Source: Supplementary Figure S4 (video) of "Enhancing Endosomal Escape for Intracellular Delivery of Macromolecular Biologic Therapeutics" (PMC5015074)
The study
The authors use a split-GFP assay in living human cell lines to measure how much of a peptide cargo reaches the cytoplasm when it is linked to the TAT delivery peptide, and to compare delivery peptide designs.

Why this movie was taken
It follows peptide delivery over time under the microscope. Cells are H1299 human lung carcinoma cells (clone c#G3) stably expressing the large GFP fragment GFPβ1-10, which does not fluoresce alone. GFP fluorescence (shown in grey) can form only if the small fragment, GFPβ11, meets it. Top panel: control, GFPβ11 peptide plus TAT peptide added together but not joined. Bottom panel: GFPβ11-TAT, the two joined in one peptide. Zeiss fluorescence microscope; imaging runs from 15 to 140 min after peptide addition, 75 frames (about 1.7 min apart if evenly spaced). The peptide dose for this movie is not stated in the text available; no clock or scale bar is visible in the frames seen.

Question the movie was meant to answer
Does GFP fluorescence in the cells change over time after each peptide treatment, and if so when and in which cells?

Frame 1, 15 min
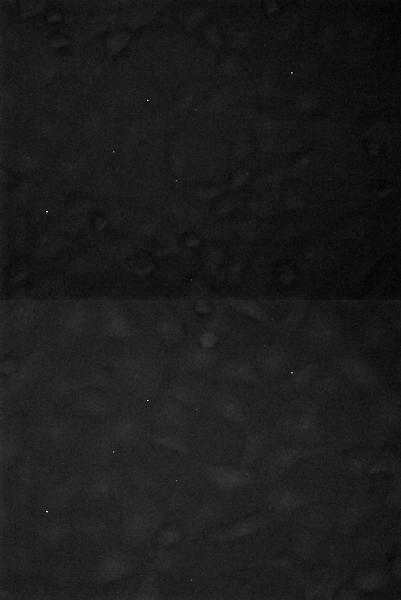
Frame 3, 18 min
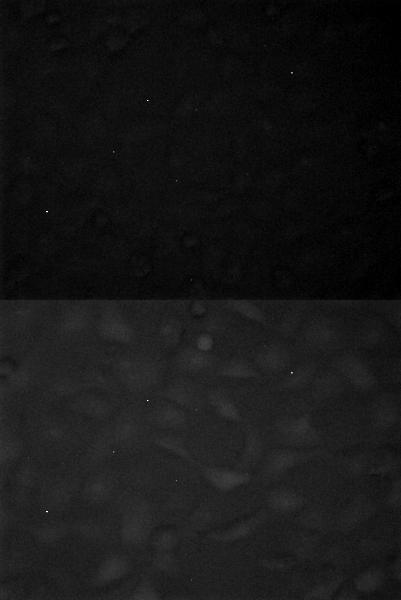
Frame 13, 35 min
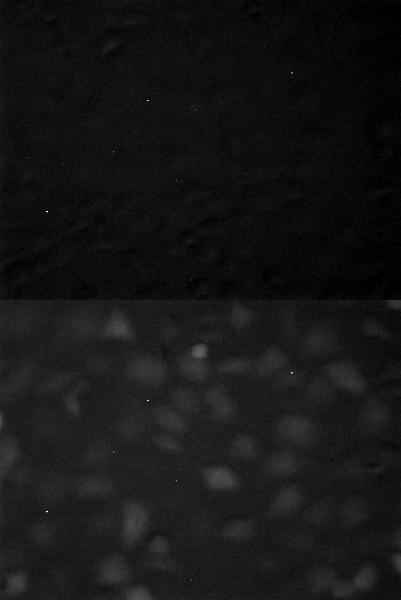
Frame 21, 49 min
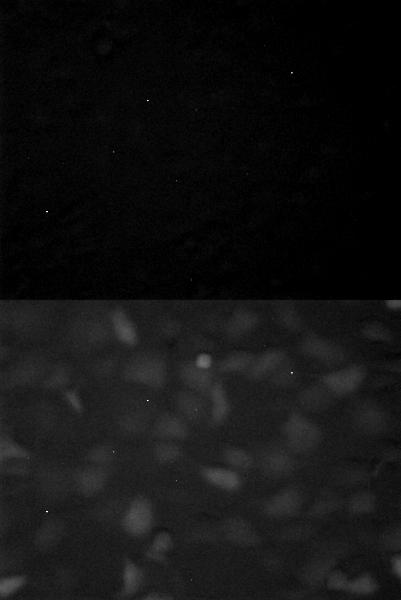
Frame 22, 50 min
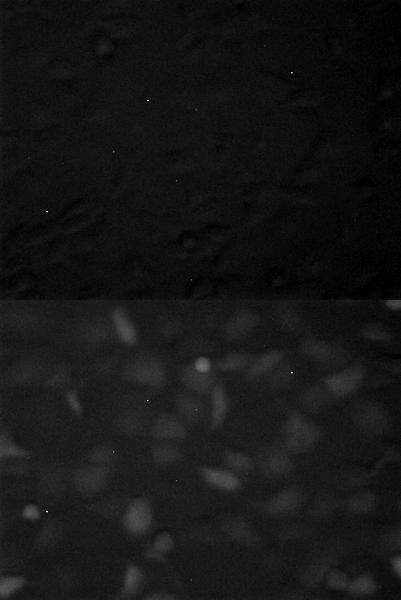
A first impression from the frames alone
Completed GFP rises within tens of minutes and levels off by about 50 min. The frames show diffuse glow in cell bodies emerging at 15-18 min, climbing most steeply to about 35 min and flattening by about 50 min, while gaps between cells do not rise in step. Split-GFP strand binding and new chromophore formation in vitro are usually reported as much slower. The inference is that cells may hold a partly matured GFPβ1-10 pool, that escape comes in one early pulse, or that assembly is unusually fast at cell temperature. Time zero is unobserved and stray light is present, so the curve is approximate.

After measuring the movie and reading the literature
Delivered GFP signal rises early, then levels off
In one filmed field, most cells given a delivery peptide joined to a GFP strand brightened early and then stopped by roughly 30 to 50 minutes; the paper already reports the rise, but its cell-sorter curve keeps climbing to two hours, and this movie cannot say why the two differ.

The cause of the early plateau is not established, and my tests of bleaching came out mixed to negative. The observation itself stands.

Cells carrying the large dark GFP fragment were given the small strand joined to TAT. Of 53 tracked cells, 49 brightened between frames 1-7 and 20-24. Some of that is chance: the same paths on the control panel went up in 18 of 52. Beyond the control's 95th percentile, 33 of 52 rose. The field mean climbed from 4.4 to 7.0 and then stayed flat, while the control never rose. After frames 20-24, only 2 of 31 tracks gained more than 20% by the end and 18 of 31 lost more than 10%. The bend is at frame 13 (11-15), with peak contrast at frame 23. Hot pixels and noise show no rescaling.

Minutes are less secure: Methods end at 140, the S4 caption at 100. The bend is at 35 or 29 min, the time constant 13 or 9 min.

The rise is published. The paper plots it by flow cytometry, cites this movie, and infers that most uptake and escape is over within the first hour. Purified fragments mature with a constant near 58 min and the FACS curve has about 53 min, both my fits to curves read by eye. So the paper's cells do not require unusually fast assembly. The movie is the outlier: FACS predicts about 1.8-fold more signal after 40-50 min, and S3b still rises between 40 and 80 min in another line.

Why? Loss under repeated light is my leading guess, at about 40%. A loss of 0.010-0.021 per min halves the misfit of FACS-shaped production, and bright cells do fade; split GFPs are known to enter dark states and bleach. Against it, a fast curve with little or no loss fits better, the predicted field fall (0.53-0.70) far exceeds the observed 0.14, and border entrants are no brighter than residents (4 of 10 above the median, p = 0.55). The higher dose, 80 against 40 µM, could saturate early, but signals of 9-17-fold elsewhere in the paper argue that the pool is not exhausted. A pre-matured pool fits the shape, but is known only after prior contact with GFP11 in vitro.

Seen: the rise and plateau in one field of one movie. Untested: every mechanism. An unimaged sister well, read at 140 min, would separate signal loss from true completion.

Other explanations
(1) Early saturation at 80 µM (movie) versus 40 µM (FACS), about 20%. For: dose differs twofold. Against: FACS dose curve still rising at 60 µM; in MDA-MB-231 at 60 µM signal rises from 2.5- to 4.0-fold between 40 and 80 min (Fig S3b; another line); other designs or chloroquine reach about 9-17-fold in GFPβ1-10 H1299, so the fragment pool is not easily exhausted. (2) Partly matured pool or fast in-cell assembly, about 8%. For: fits the fast, nearly loss-free shape; pre-matured fragment is up to 150-fold faster in vitro. Against: needed prior GFP11 contact; same-line FACS (tau about 53 min) resembles purified fragments (tau about 58 min). (3) One early escape pulse: the authors' own reading of the FACS; with S1 maturation and no loss it fits the movie poorly (rms 0.43-0.47 vs 0.13), so it cannot explain the speed alone. (4) Cell spreading, focus or background subtraction as main cause of the plateau, about 10%: one field, widefield, dense cells. (5) Stray light or peptide glow as cause of the rise, under 5%: control flat; but cells lacking GFPβ1-10 were not filmed.

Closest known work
Nearest is the source, PMC5015074 (opened): same rise in the same H1299 system by FACS; differs only in a 2 h rather than about 30-50 min plateau, which is what is left, unexplained. PMC6342966 (opened): maturation about 5-6 h, much faster if pre-matured on GFP11; in vitro, 25 °C. PMC5871787 (opened): split-GFP assembly, maturation rate 0.018/min for the full-length parent, dark states and bleaching; no TAT delivery. PMC10423278 (opened): R9-GFP11 in plants, in vitro complementation over 5 h. PMC8412273 (opened): real-time TAT-calmodulin delivery with dye-labelled cargo, so no maturation step. PMC4680871 (opened): split-GFP CPP assay; no comparable curve in the passages found.

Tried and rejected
Display rescaling and duplicate frames. Stray-light flicker as cause. Uncorrected count of 49 of 53 as proof of 'most cells': the control-path null cut it to 33 of 52. Bleaching as a shown cause: best loss models predict too large a fall and entrants are not brighter (10 entrants, 18 residents; first version with 7 entrants). Time constant by brightness (11.1, 8.5, 5.5 min bright to dim): dim cells are near the floor, not interpreted. Motion per frame cannot choose between 100 and 140 min. Could not be run: cells lacking GFPβ1-10, an unimaged sister well, illumination on/off, permeabilised-cell maturation.

